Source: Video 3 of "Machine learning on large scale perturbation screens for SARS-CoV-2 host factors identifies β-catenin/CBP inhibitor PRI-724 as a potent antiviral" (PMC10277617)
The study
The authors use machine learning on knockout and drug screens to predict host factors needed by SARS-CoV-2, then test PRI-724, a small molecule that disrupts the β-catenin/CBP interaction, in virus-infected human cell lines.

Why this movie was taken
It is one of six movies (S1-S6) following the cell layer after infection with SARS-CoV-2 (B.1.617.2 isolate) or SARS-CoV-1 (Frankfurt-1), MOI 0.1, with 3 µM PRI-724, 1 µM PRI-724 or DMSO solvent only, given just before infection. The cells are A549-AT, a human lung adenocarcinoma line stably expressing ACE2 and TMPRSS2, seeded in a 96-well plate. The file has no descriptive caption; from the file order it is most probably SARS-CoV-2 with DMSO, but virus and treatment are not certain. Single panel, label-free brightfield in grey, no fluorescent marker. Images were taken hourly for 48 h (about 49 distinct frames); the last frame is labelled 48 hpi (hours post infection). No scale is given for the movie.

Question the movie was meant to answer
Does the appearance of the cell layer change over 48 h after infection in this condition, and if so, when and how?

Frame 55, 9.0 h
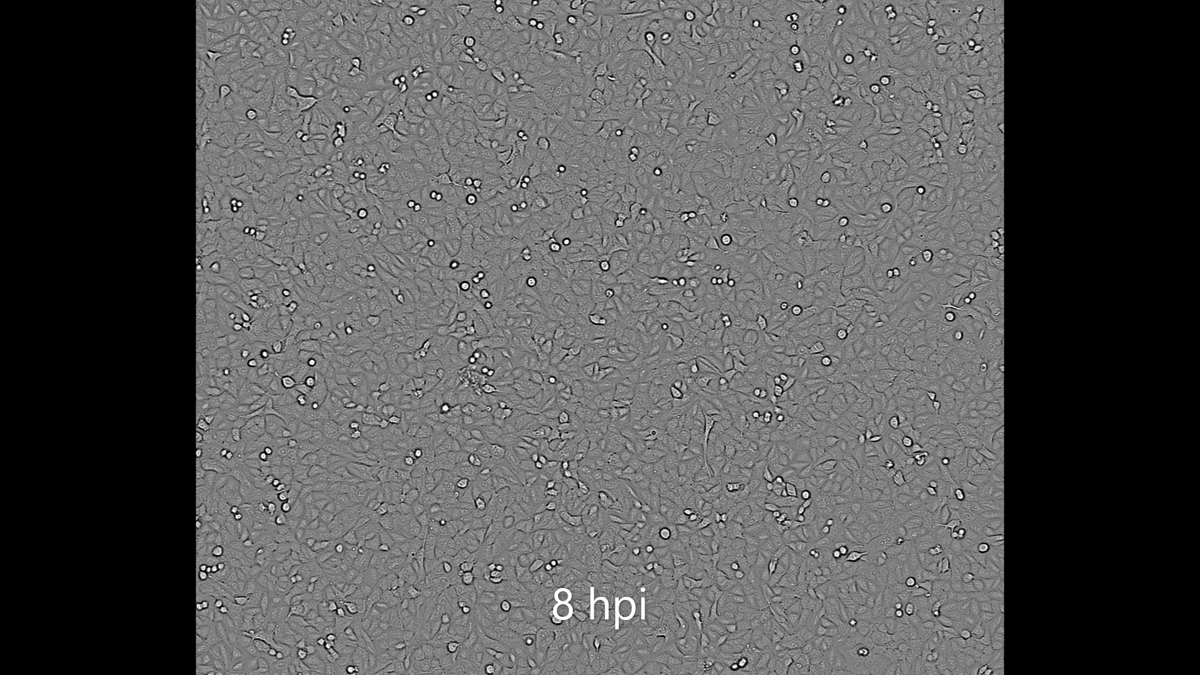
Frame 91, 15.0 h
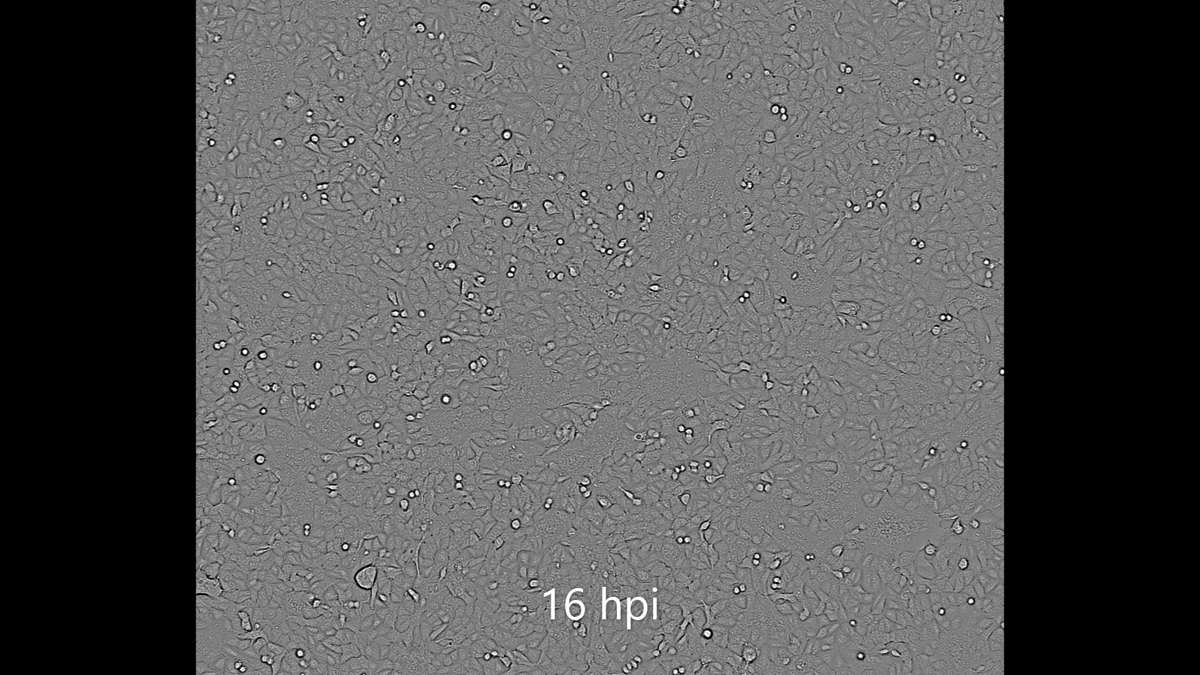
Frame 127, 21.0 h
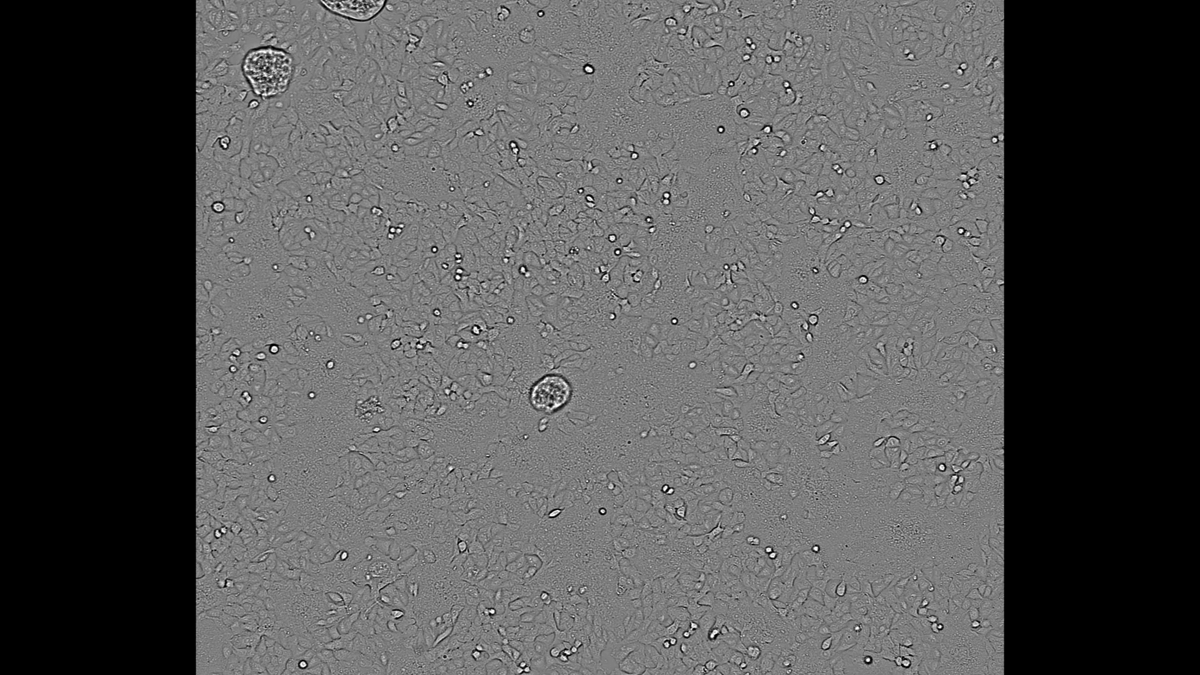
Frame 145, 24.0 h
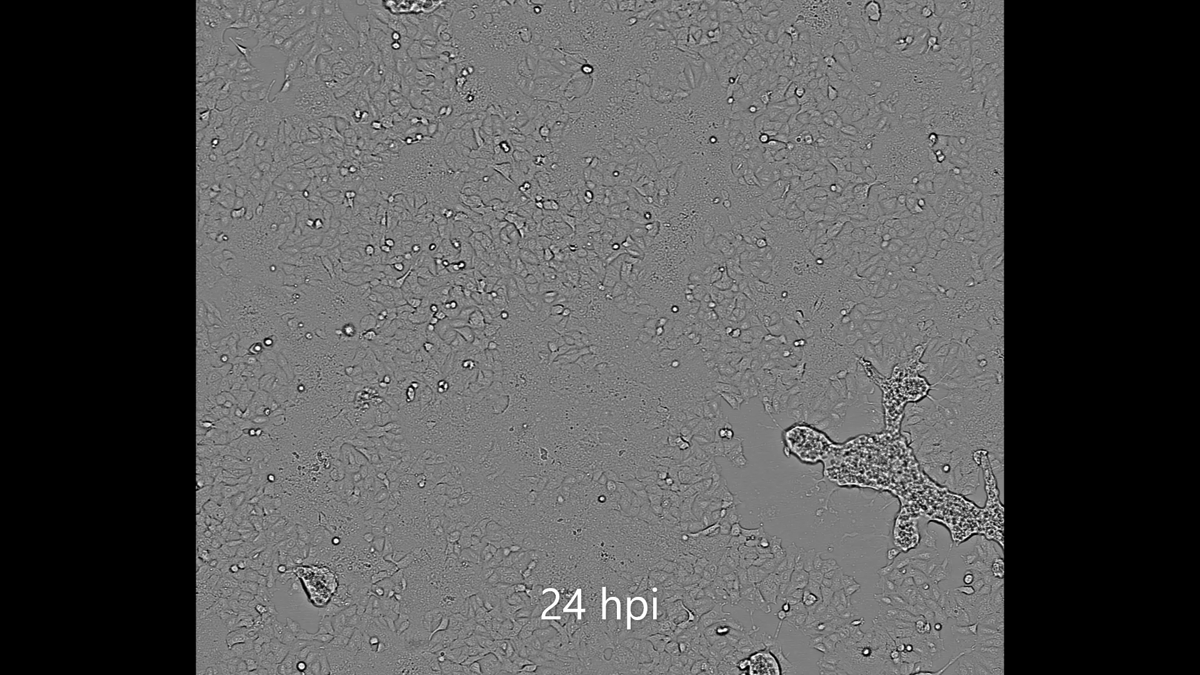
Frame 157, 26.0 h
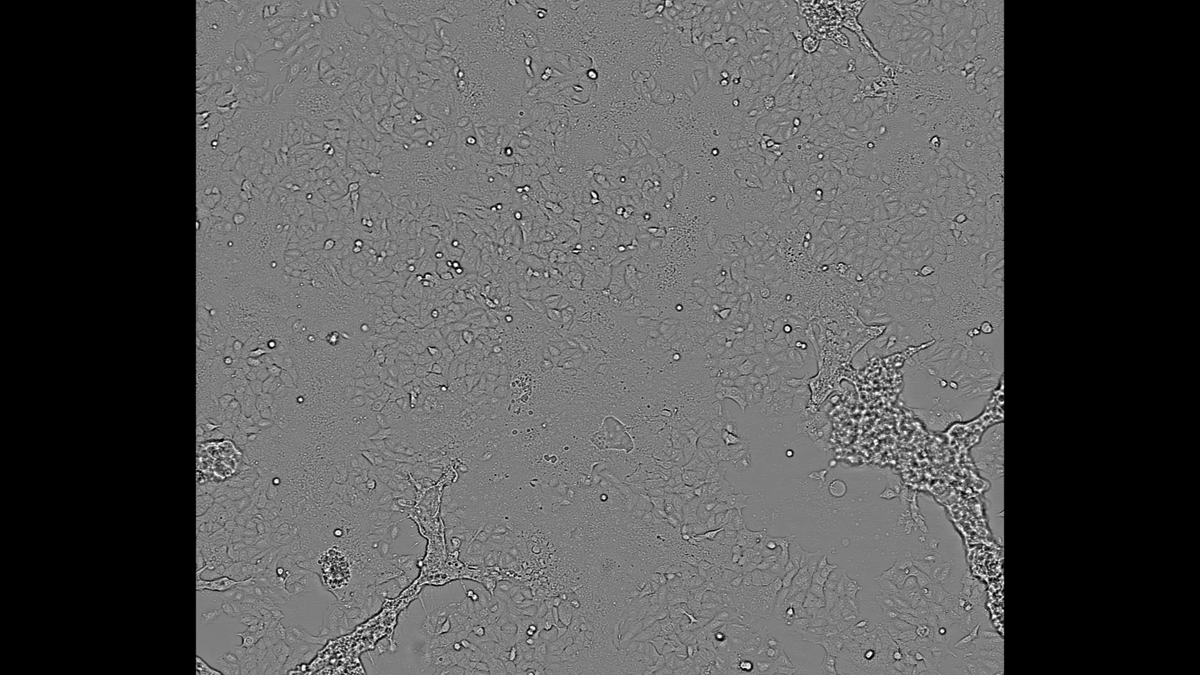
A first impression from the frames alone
Large rounded bodies settle, re-spread into the intact sheet, and the first small collapses follow beside them. Seen: a thick-rimmed body, much larger than a mitotic cell, is absent from the lower site at 13.7 h and present at 15.0 h. It is oval at 16.3 h, angular at 17.7 h, star-shaped with radiating processes and a granular centre at 19.2 h, and almost flattened into the sheet by 21.0 h. A compact collapsed body appears about one or two body widths away at 24 h. A similar ring-like body sits near the upper corner at 10.8-13.7 h, is faint by 15.0 h, and the first contracted syncytium appears close by at 19 h. This is the reverse of the collapse described in the notes. Inference: a giant or already fused cell can re-attach and spread, perhaps seeding a new fusion focus at a distance from any existing one. A polyploid cell in a slow mitosis, or one that rounded locally and re-spread, could explain the lower body; the link to the collapses rests on two cases and approximate positions.

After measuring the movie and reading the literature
Large cells ball up, then flatten again
In a virus-infected cell layer, a few oversized and probably fused cells pull themselves into a ball within the sheet and flatten again hours later, but the larger collapses nearby come from separate patches that were already forming.

First, what is missing: nuclei cannot be counted, there is no uninfected movie and sampling is hourly. Fusion and dependence on infection are therefore inferred, and the cause is untested.

The first reader was right that oversized bodies flatten back into the sheet, but wrong about where they come from and what they do. The movie is SARS-CoV-2 with DMSO, by match to Figure 2. At the lower site nothing large exists at 13 h. At 14 h a broad flat patch inside the sheet pulls inward, becomes a thick-rimmed body by 15 h, and by 21-23 h is a flat granular patch. The upper body starts as an angular cell contracting in the sheet at 9 h, is a ring at 11-14 h and is flat at 15 h. Their bright interiors cover about 110-250 px, against a median of 27 px for rounded cells. Neither landed from the medium.

Neither seeded a collapse (0 of 2). Below, the bare area at 24 h lies about 90 px from the flattened body, and borders there had faded at 17-19 h while the body was still raised. Above, the syncytium that contracts at 19 h is already a granular patch at 12-14 h, before the body re-spread. Two facts cut the other way: the lower focus faded only after its body had appeared, and the upper syncytium's gap reached the edge of the body's position. Later merging remains possible.

Flattening after contraction was seen at 2 of 2 bodies here and 4 of 4 sites followed in Video 2, though one took about 11 h and one was irregular. A search blind to fate returned 3 sites across six movies, all in these two, and all 3 were flat 8 h later; it missed 3 of 6 known sites, so absence elsewhere is weak. Against a general rule, 4 contracted patches did not re-spread: the 19 h syncytium here and 3 in Video 1. Contraction is sometimes reversible; why is unknown.

The best account is transient contraction of small early syncytia. A giant cell in failed mitosis fits the smooth upper body, and a dying cell could explain the lower patch breaking into specks.

The source passages read do not describe this cycle. The nearest study opened, label-free imaging of SARS-CoV-2 syncytia, covers nuclear clustering and organelles; I found no reversible rounding, in a limited search (also). Nuclear-label imaging every 5-10 min with a mock well would settle it. Interest is modest.

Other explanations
1. A floating fused body lands, re-attaches and seeds a new focus (first reader): about 0.04. Against: both bodies are seen forming from sheet cells (14 h lower, 9 h upper); footprints separate; foci fade before the bodies flatten. For: proximity, and the lower focus fades only after the body appears.
2. Polyploid or giant mononucleate cell in slow or failed mitosis: about 0.15; best for the upper body, a smooth sphere for about 4 h. Against: no two daughters; angular shape, processes and multi-granule patch in the lower body.
3. Dying giant cell that flattens as it lyses: about 0.1. For: the lower patch breaks into specks at 22-24 h. Against: Video 2 site 640,363 enlarges as a stable granular patch.
4. Flattened body absorbed into an adjacent syncytium: compatible with the main explanation, not excluded at either site.
5. Focus, splice or drift artefact: about 0.01.

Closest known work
Nearest opened: PMC11166935 (passages): label-free time-lapse of SARS-CoV-2 syncytia from about 10 h with nuclear clustering. Same object; no round-then-flatten cycle in those passages, which is what is left as new.
PMC8384103 (passages): spike syncytia grow, bubble and die by pyroptosis; an irreversible fate.
PMC9651868 (passages): released airway syncytia carry infectivity; nearest to seeding, no re-attachment in the passages read.
PMC8104966 (passages): small spike syncytia amalgamate; contractility suggested to help fusion; no reversible rounding in those passages.
PMC8124513 (opening only): floating cancer cells can re-attach; not syncytia, not in-sheet.
PMC4690882 (opening only): small HIV T-cell syncytia pass virus by transient contact.

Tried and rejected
Closed dark-ring detector: found both known bodies here (lower only at 16 h) but none of the four Video 2 sites; it also gave two single hits elsewhere in Video 2 (748,336 at 3 h; 813,10 at 10 h) that I did not follow, and a bright round body at 25 h here beside the collapse, likewise not followed. Thick-rim component search: re-found both bodies and 2 Video 2 sites; in Videos 1, 4, 5, 6 it returned clusters or single cells; one triangular cell in Video 4 stayed round to 24 h. Fate-blind search: 3 sites, none outside Videos 2 and 3, but missed 3 of 6 known sites including the upper body. Rejected: landing from the medium; seeding of the collapses. Re-spreading in Video 1: 0 of 3; two stayed round at least 10 h and one was gone by 36 h.

